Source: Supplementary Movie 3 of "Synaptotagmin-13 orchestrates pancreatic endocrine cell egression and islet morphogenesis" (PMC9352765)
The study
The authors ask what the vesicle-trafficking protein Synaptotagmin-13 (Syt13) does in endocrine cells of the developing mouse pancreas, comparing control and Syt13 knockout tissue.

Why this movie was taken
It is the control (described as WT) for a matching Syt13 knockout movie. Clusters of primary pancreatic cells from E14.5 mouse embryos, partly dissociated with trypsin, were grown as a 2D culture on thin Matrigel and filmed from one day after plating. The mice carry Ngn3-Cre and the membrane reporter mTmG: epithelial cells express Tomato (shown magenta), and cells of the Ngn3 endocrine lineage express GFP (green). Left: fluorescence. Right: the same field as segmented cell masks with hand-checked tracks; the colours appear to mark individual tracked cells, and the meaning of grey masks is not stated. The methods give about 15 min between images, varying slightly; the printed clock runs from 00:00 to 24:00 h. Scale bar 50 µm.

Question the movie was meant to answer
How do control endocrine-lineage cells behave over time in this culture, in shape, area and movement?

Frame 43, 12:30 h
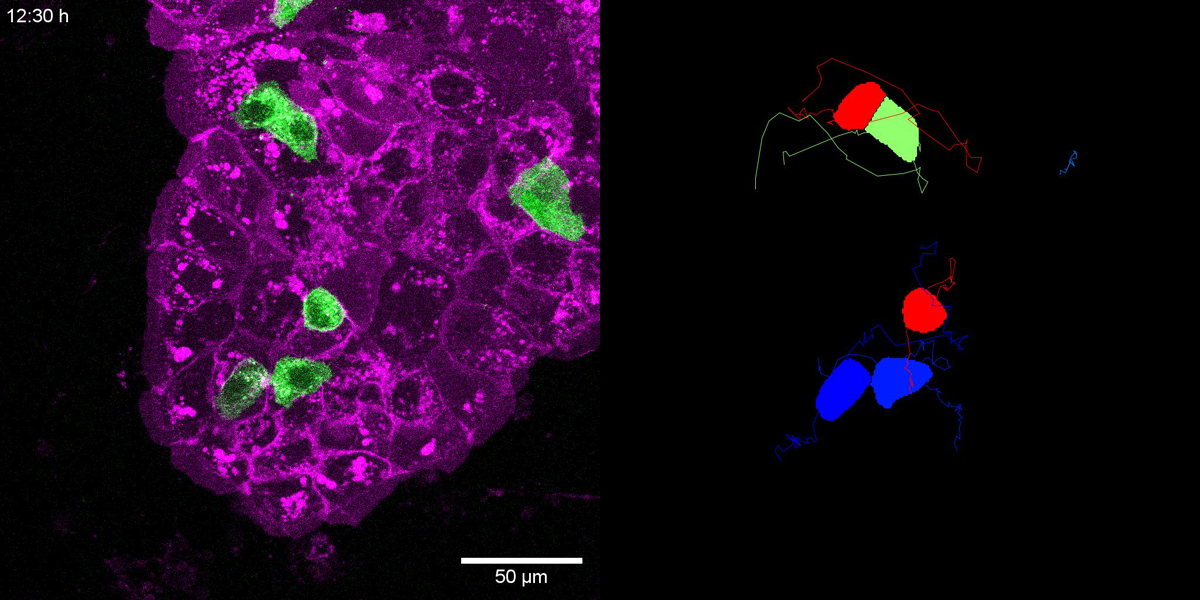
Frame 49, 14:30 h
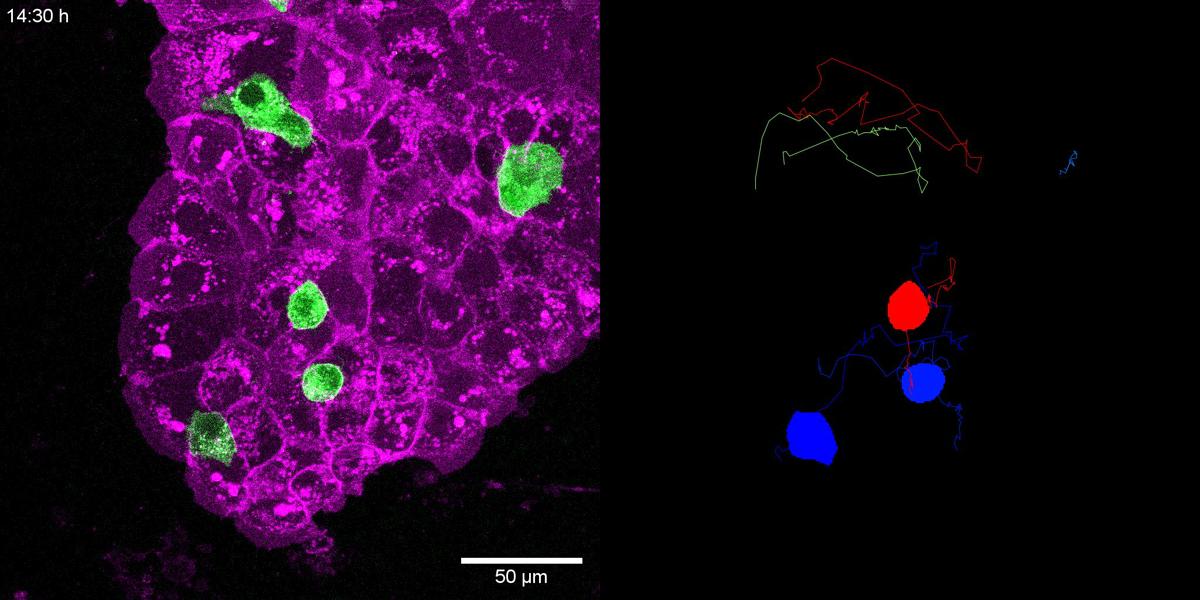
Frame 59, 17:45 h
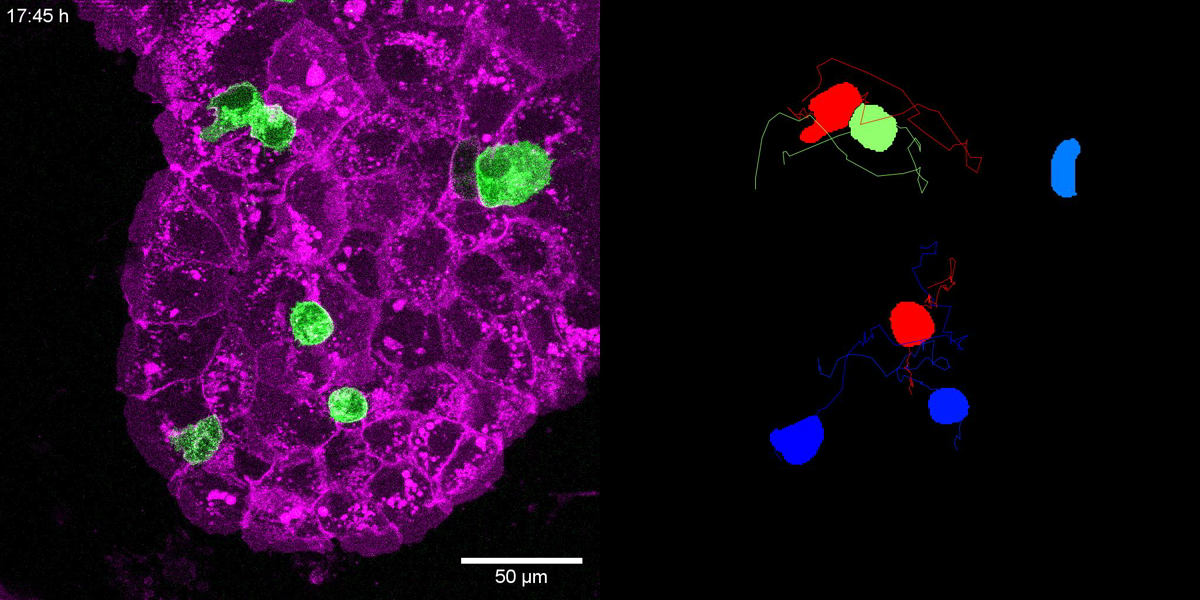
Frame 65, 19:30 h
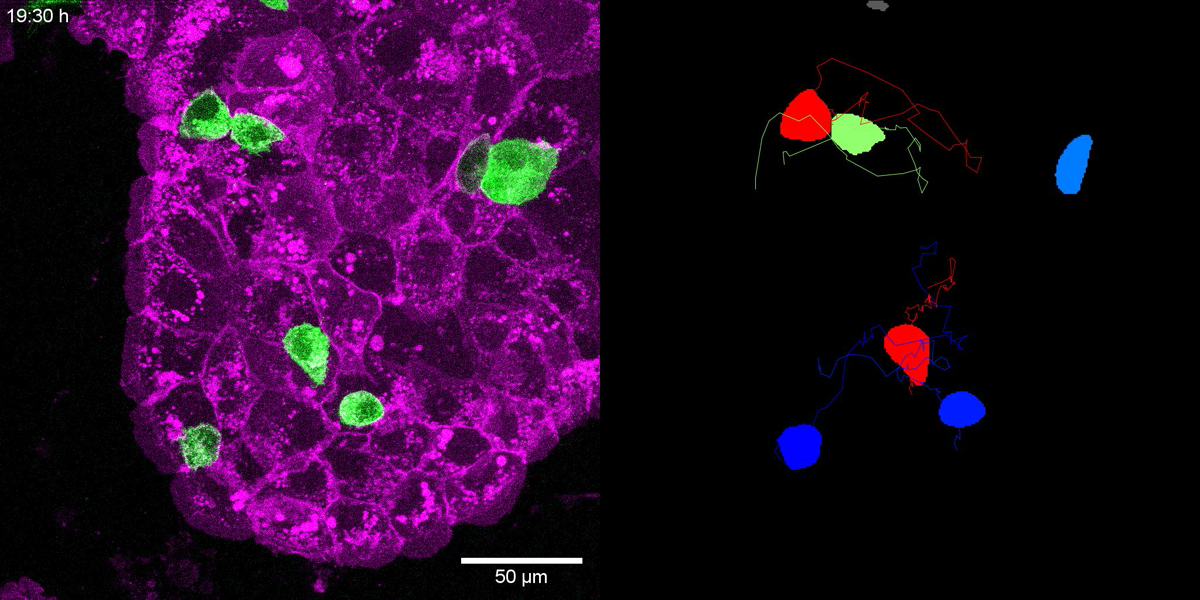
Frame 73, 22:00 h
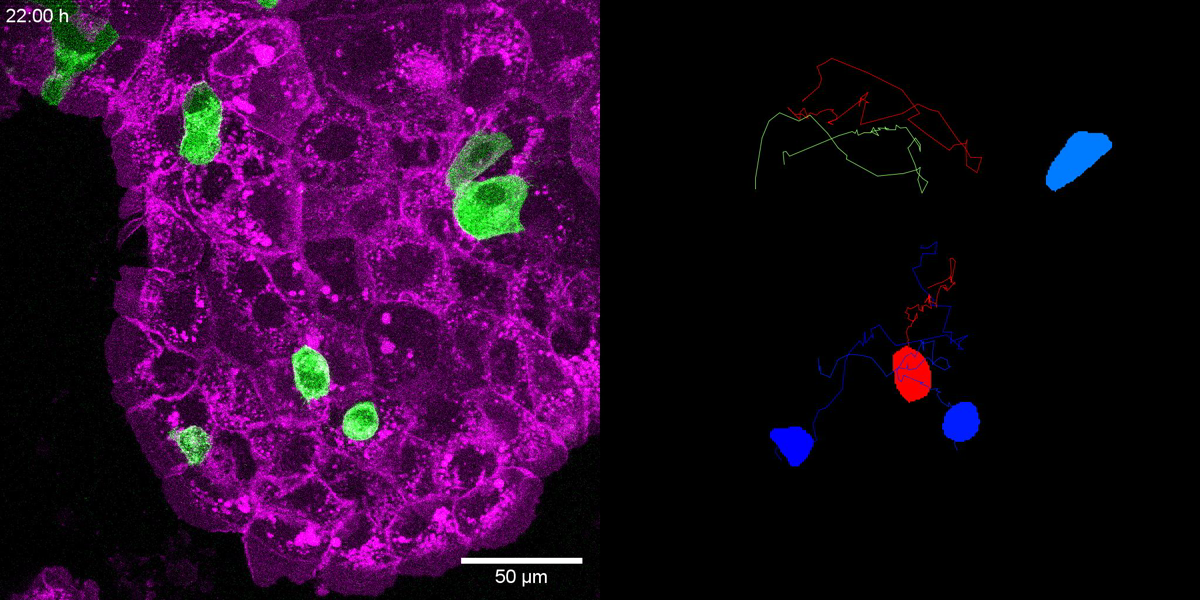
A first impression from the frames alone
Both low-GFP cells are first seen pressed against a brighter lineage cell. Seen: the late cell gains GFP while broadly touching the large inner cell, then keeps only a pointed contact by 24:00. The dual-reporter cell is broadly attached to the brighter wedge cell at 00:00 and later leaves it. Established: Notch lateral inhibition would tend to disfavour Ngn3 in immediate neighbours, whereas sister cells or local niches can give adjacent endocrine cells. Inference: new lineage cells may arise beside older ones, perhaps as siblings, and then loosen contact. Two cases may be chance, and the dual-reporter cell may not be new (separate finding).

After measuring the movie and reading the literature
One late-labelled cell lies against an older one
In one film, one of one pancreatic cells seen switching on its endocrine-lineage label did so while touching an already labelled cell and later nearly lost that contact, which chance can explain and which does not look like a birth as sisters during the film.

The test this idea needs, the positions of many label onsets compared with ordinary cells, cannot be run here: the films contain one clear onset. What follows describes that one cell.

In this culture of embryonic mouse pancreas, cells that have expressed Ngn3 switch from a red to a green membrane label. The first reader saw two dim green cells, each pressed against a brighter one, and suggested that new lineage cells arise beside older ones, perhaps as siblings.

One of the two is a real switch. A compact red cell at the right has background green until about 14:45 h, is securely green from 16:30 h and reaches 77% of its neighbour's brightness by 24:00 h. Spill-over does not explain this: the whole cell is outlined, while tissue around the bright cell shows only slight haze. Contact shrinks from about 23 µm to 5 µm, mostly after 21:45 h. The other cell was already green in its first measured frame and brightens only modestly late, as it shrinks. It touches the wedge cell, then a second bright cell, then neither. So the count is one onset, and one of one touching.

The red cell can be traced back by eye, with three less certain steps, to about 05:00 h. No division was seen. It is clearly touching the bright cell by 13:00 h and was perhaps close as early as 06:00 h; which of the two moved is uncertain. The bright cell was green from the start, at least 16 h earlier. Published imaging found symmetric endocrine sisters switching on within 0.8 ± 0.4 h of each other (PMC4364879). Birth as sisters during the traced period is thus unlikely; a division before it is not excluded.

Chance is a sufficient account. A rough, probably over-segmented count puts 18-24% of red cells against a green one, so a single touching onset is expected about one time in five. Red tissue around the same bright cell did not switch, though its cells were not counted one by one. The knockout movie gave no clear onset; one dim cell there sat 24-54 µm from any bright cell.

Cause is untested. The green label is permanent and lags Ngn3, so neither Notch signalling nor the position at fate choice can be read from it.

The source paper uses this movie only for speed, area and solidity, in Supplementary Fig. 7. Islets are already known to be aggregates of several progenitors (PMC7541446). What remains is one well-filmed example of an ordinary encounter.

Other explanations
1. Siblings (about 8%). FOR: PMC4364879 reports symmetric endocrine pairs, and daughters can drift up to 64 µm in 24 h. AGAINST: 0 divisions seen in the back-track; the bright cell was green from 00:00, a gap of at least 16 h, against 0.8 ± 0.4 h between symmetric siblings (a different reporter). Division before frame 19 with asynchronous onset is not excluded.
2. Shared niche or contact-promoted onset (about 12%). FOR: touching precedes visible GFP by at least 2.5 h. AGAINST: surrounding tissue stays near background; 18-24% chance baseline; 1 event.
3. Lateral inhibition absent or escaped: not testable and given no weight. The reporter is permanent and late, and the older cell may no longer express Ngn3 or Notch ligand (established knowledge), so adjacency does not contradict Notch.
4. Focus or z-movement of an already labelled cell (about 6%). AGAINST: Tomato outline and nucleus are in view before GFP, and GFP rises steadily. A single displayed plane or projection cannot wholly exclude it.
5. Spill-over or membrane transfer (about 4%). FOR: slight haze in the ring (8-10 vs 7.6). AGAINST: whole cell with far outline is filled, and GFP keeps rising as contact shrinks.

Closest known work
PMC4364879 (passages opened), nearest: live imaging of mouse pancreatic explants with Neurog3-RFP and ancestry tracking. Same: filming new endocrine cells switching on. Differs: sibling fate and timing with a direct reporter in 3D; contact with unrelated older endocrine cells is not measured in the passages read.
PMC7541446 (passages opened): clonal tracing shows islets are polyclonal aggregates of several progenitors. Same: unrelated endocrine cells come together. Differs: fixed tissue, no onset timing.
PMC9352765 (source; passages opened): mentions the peninsular model of local egression into proto-islets.
Left as new: only one filmed example, in 2D culture, of an onset in contact with an older lineage cell, followed by near-complete loss of contact. Seven searches returned no paper, judged by titles and openings, measuring distance of Ngn3-lineage onsets to older lineage cells; absence from these searches is weak evidence.

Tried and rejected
Treating the dual-reporter cell as a second onset: rejected, GFP was high from its first measured frame; calling it flat for the whole film was also too strong, since late spot values are 129-176 (the full series in a check is cut at frame 58). Counting dim knockout objects as onsets: rejected, no sustained rise. Fixed nuclear disc for the late cell after frame 63: abandoned because it ran into the bright neighbour, replaced by the authors' mask. Dual-cell contact fractions depend on the authors' masks, which omit cells in some frames. The frame-27 distance of 0 in a check is a threshold artefact.

